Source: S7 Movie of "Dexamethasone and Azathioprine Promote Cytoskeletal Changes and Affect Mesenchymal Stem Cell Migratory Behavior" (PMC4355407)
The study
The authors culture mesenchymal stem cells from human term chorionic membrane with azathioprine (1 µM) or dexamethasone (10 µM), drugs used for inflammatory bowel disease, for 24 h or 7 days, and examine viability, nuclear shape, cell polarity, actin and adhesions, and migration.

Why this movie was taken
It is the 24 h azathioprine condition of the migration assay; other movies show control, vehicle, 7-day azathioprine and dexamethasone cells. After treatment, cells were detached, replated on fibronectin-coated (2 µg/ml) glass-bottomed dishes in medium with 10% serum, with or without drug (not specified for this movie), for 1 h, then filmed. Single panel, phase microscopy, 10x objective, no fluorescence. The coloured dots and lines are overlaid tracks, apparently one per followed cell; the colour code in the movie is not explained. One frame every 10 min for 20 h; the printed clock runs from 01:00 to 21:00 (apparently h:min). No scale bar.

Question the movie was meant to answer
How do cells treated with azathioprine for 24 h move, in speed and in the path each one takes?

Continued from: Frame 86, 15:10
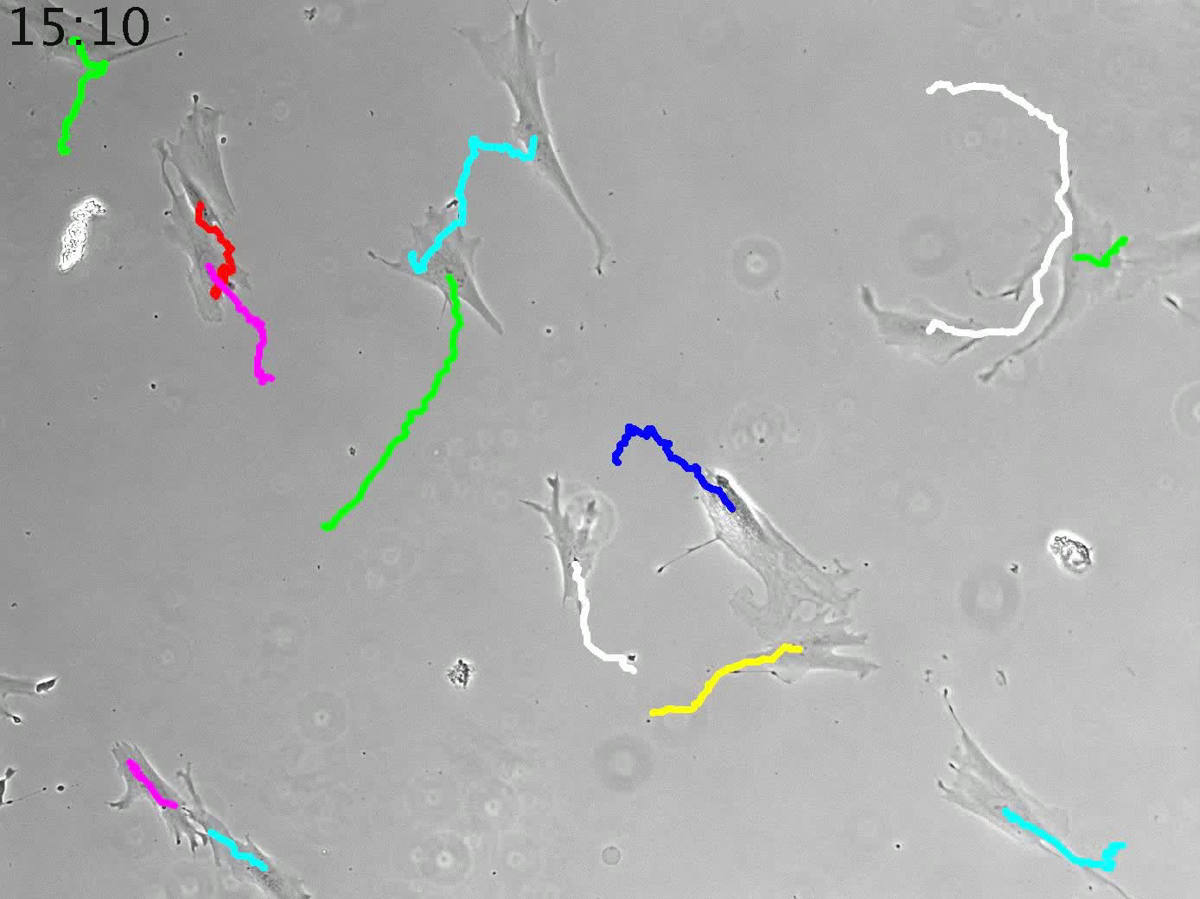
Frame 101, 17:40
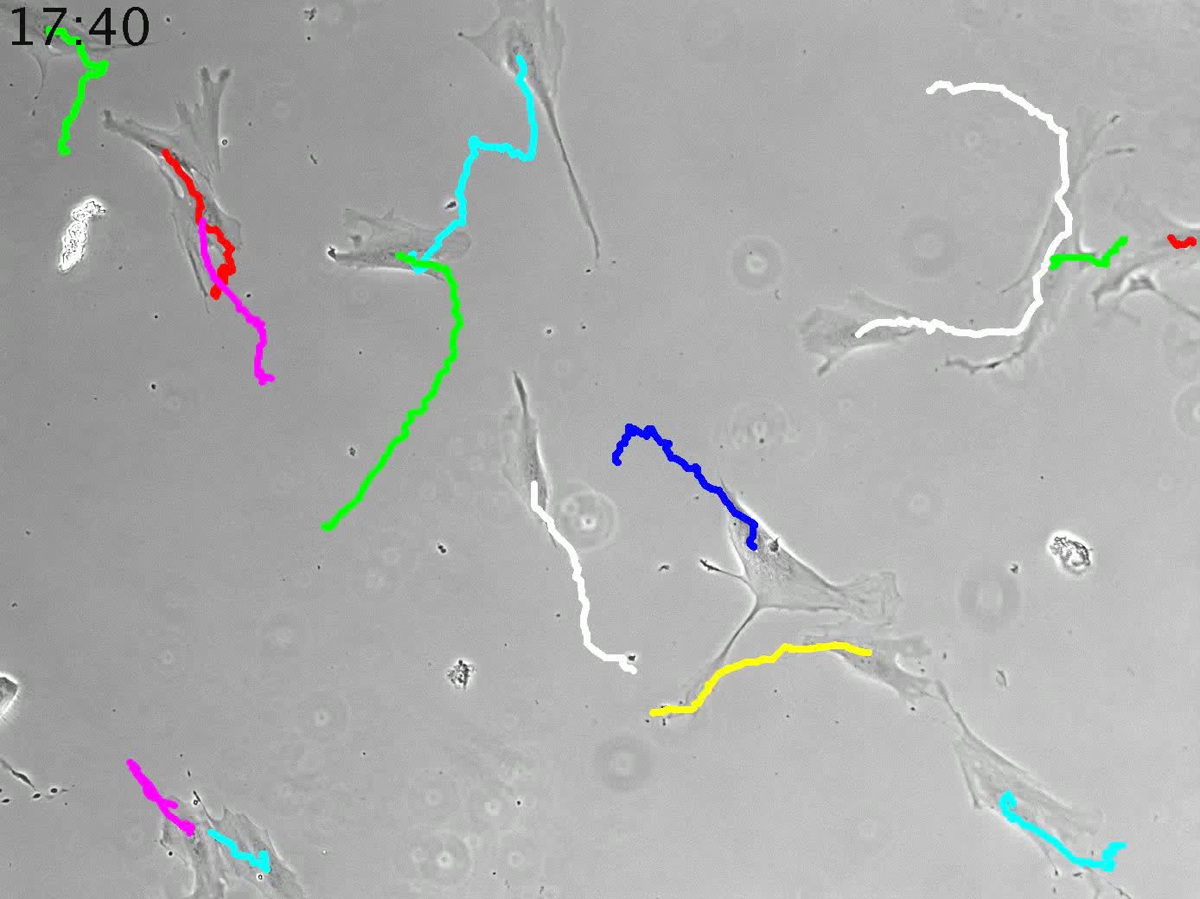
Most cells now steer by replacing their front and releasing the rear, though some remain anchored. The small cell below the pair turns through nearly a right angle. It probes sideways with an arm that is extended, shortened and rebuilt, and its nucleus swings toward that side between about 15:40 and 16:30, while the old tail is still extended. The tail then shortens and is gone by about 17:00. The new front thus redirects the cell first, and rear release probably completes the turn.

The central cell's single front did not last: its lamella splits into a broad arm and a thin process laid along the faster daughter's former path, and its nucleus slows. Following adhesive material left by that daughter is possible. The daughter keeps moving at much the same pace as during the contact, and its front now reaches the lower-right cell's process. Its sister narrows to a spindle and keeps travelling.

The cell formerly above the centre advances while its rear tip stays fixed, drawing out a long tail. The upper-right cell leaves its neighbour's arm yet continues with a broad front. One lower-left daughter reverses toward its sister, so their separation was temporary.

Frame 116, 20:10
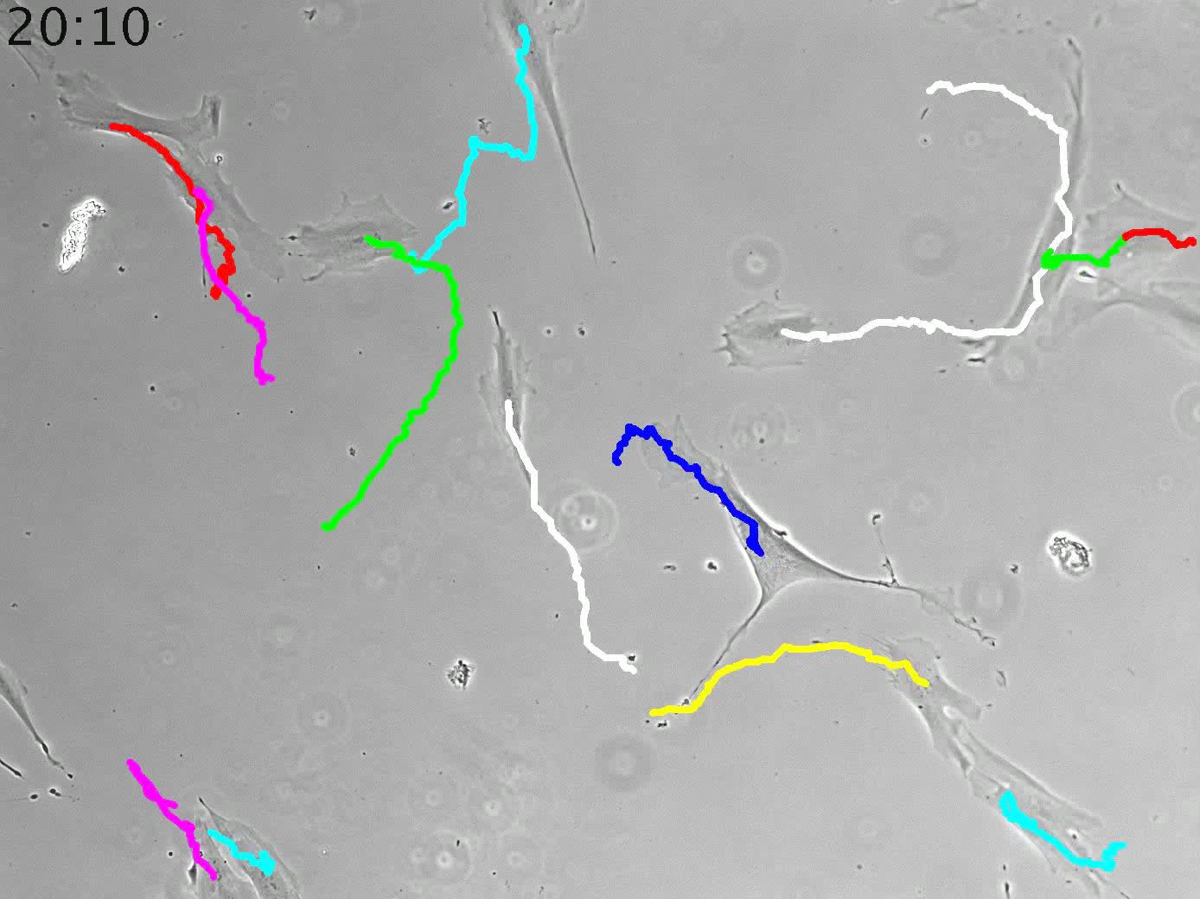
The cells keep repolarising on their own: some travel with a maintained front, while others are held by competing anchors. The small cell formerly below the pair extends a long arm by 18:00, shortens it by 19:00, then spreads a broad, spiky front as its nucleus inches ahead, so its sharp turn was not followed by fast travel. The upper-right cell moves nearly straight behind a renewed front, and the spindle-shaped daughter keeps its course.

The central cell loses its short side process, and its broad arm collapses by about 19:00 into a thin, beaded strand. The cell is now stretched over three thin arms with its nucleus nearly still, probably because tension is balanced between distant adhesions.

The close pair is no longer moving together: the upper nucleus advances while its partner's slows and spreads a sheet back toward the small cell, almost touching it. The faster daughter now overlaps the stalled lower-right cell, and a lower-left daughter moves alongside its sister. Neither encounter causes clear recoil. Comparing speed or persistence with untreated cells still needs the control.

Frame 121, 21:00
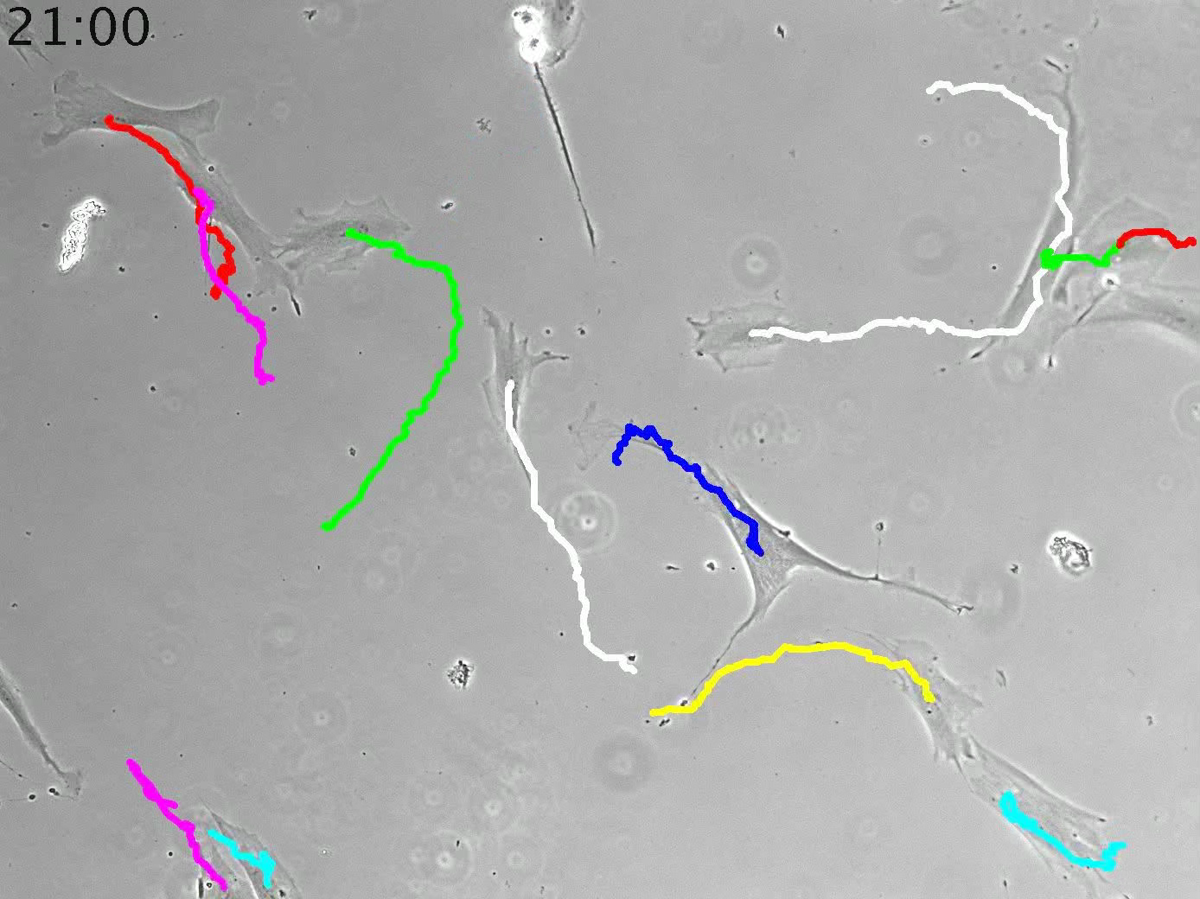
The cell formerly above the centre, which was drawing out a long tail, leaves migration and rounds up. Still elongated at 20:30, it is a phase-bright body by 20:40 and two adjoining bright bodies by 21:00, while its tail thins into a straight fibre still tethered to fibronectin. Cleavage fits best, as in the earlier divisions, but the movie ends before respreading, so blebbing or death remains possible. Its track ends after 20:20, just before rounding.

The upper-right cell keeps moving nearly straight. The spindle daughter splits its front into fingers and a lasting side arm as its nucleus inches on. The central cell shortens its right arm and pushes a thin sheet from its old rear, yet its nucleus stays put. The small cell creeps up to the close pair's lower cell and now touches or overlaps it without clear recoil.

After azathioprine, these cells can thus protrude, travel, turn and divide, mostly in bouts; any drug effect on speed or path needs the control.

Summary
After 24 h in azathioprine, the stem cells migrate as a contest between protruding arms: one pole must pull forward while the others release. At 01:00 all twelve tracked cells are attached and spread. By 03:00 most are stretched between opposed poles with nearly stationary nuclei, and only the upper-right and top cells have clearly moved. From 05:00 more cells convert arms into travel. The small cell below the close pair moves almost straight from about 07:40 to 12:40, then curves and turns sharply between about 15:40 and 16:30. The central cell stalls, breaks free after 10:10, then is held again between thin arms by about 19:00. Division interrupts migration: the low central cell rounds by 07:40 and its daughters respread by 08:30; the lower-left cell divides around 12:20; the right-hand cell very probably divides at about 11:00 to 11:20; and the cell formerly above the centre appears to cleave at 21:00. Neighbours often touch or overlap without clear recoil.

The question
The cells move slowly, in bouts, and unequally: by 05:00 most have moved less than their own length. By 21:00 the upper-right cell's path is roughly two and a half times as long as the lower-right cell's, and it ends over three times as far from its start. Most longer paths are smooth but curved, with nearly straight stretches and occasional sharp turns; the slowest cells make short, wavering paths. Without a scale bar, absolute speed cannot be read.

The paper's control movie gives a relative answer. For tracks lasting at least 17 h, median path length per hour is similar (azathioprine about 9% higher; 8 and 10 cells), but the azathioprine paths are straighter: displacement divided by path length has a median of 0.69, against 0.26 in the control. Median net displacement is about three times larger. This does not establish a drug effect: two 7-day vehicle movies give 0.40 and 0.45, single control cells reach 0.90, and the 7-day azathioprine movie gives 0.46. Each is one field, no 24 h vehicle is available, and drug presence during filming is unknown. The safest reading is that 24 h of azathioprine does not block migration and does not visibly reduce speed or straightness; higher persistence is a possibility to test.

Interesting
1. Cells divide despite the purine antimetabolite. Two divisions are clear; two more are probable. In other cells, incorporated thioguanine can cause damage after a further round of replication, so completed mitosis does not exclude later harm. Test: EdU, γH2AX and lineage tracking through two cycles, with controls.

2. Daughters may travel better than their mothers. The low central cell was not stationary before it rounded, but both daughters afterwards covered ground about twice as fast, and the tracked daughters of the other two mothers also outpaced them. Rounding could clear competing adhesions and reset polarity. Confidence is low, because many undivided cells also sped up after the first four hours, and one lower-left daughter reversed. Test: follow labelled paxillin and compare speeds before and after many divisions with time-matched undivided cells.

3. Contact often guides cells and rarely repels them. The upper-right cell followed its neighbour's arm, and the initially faster daughter kept its pace while the central cell's front overlapped it. Control cells also stay in contact for hours without clear recoil, so weak repulsion is probably a property of these cells and not of the drug. Test: score paired collisions with and without drug, alongside Rac1 activity imaging.

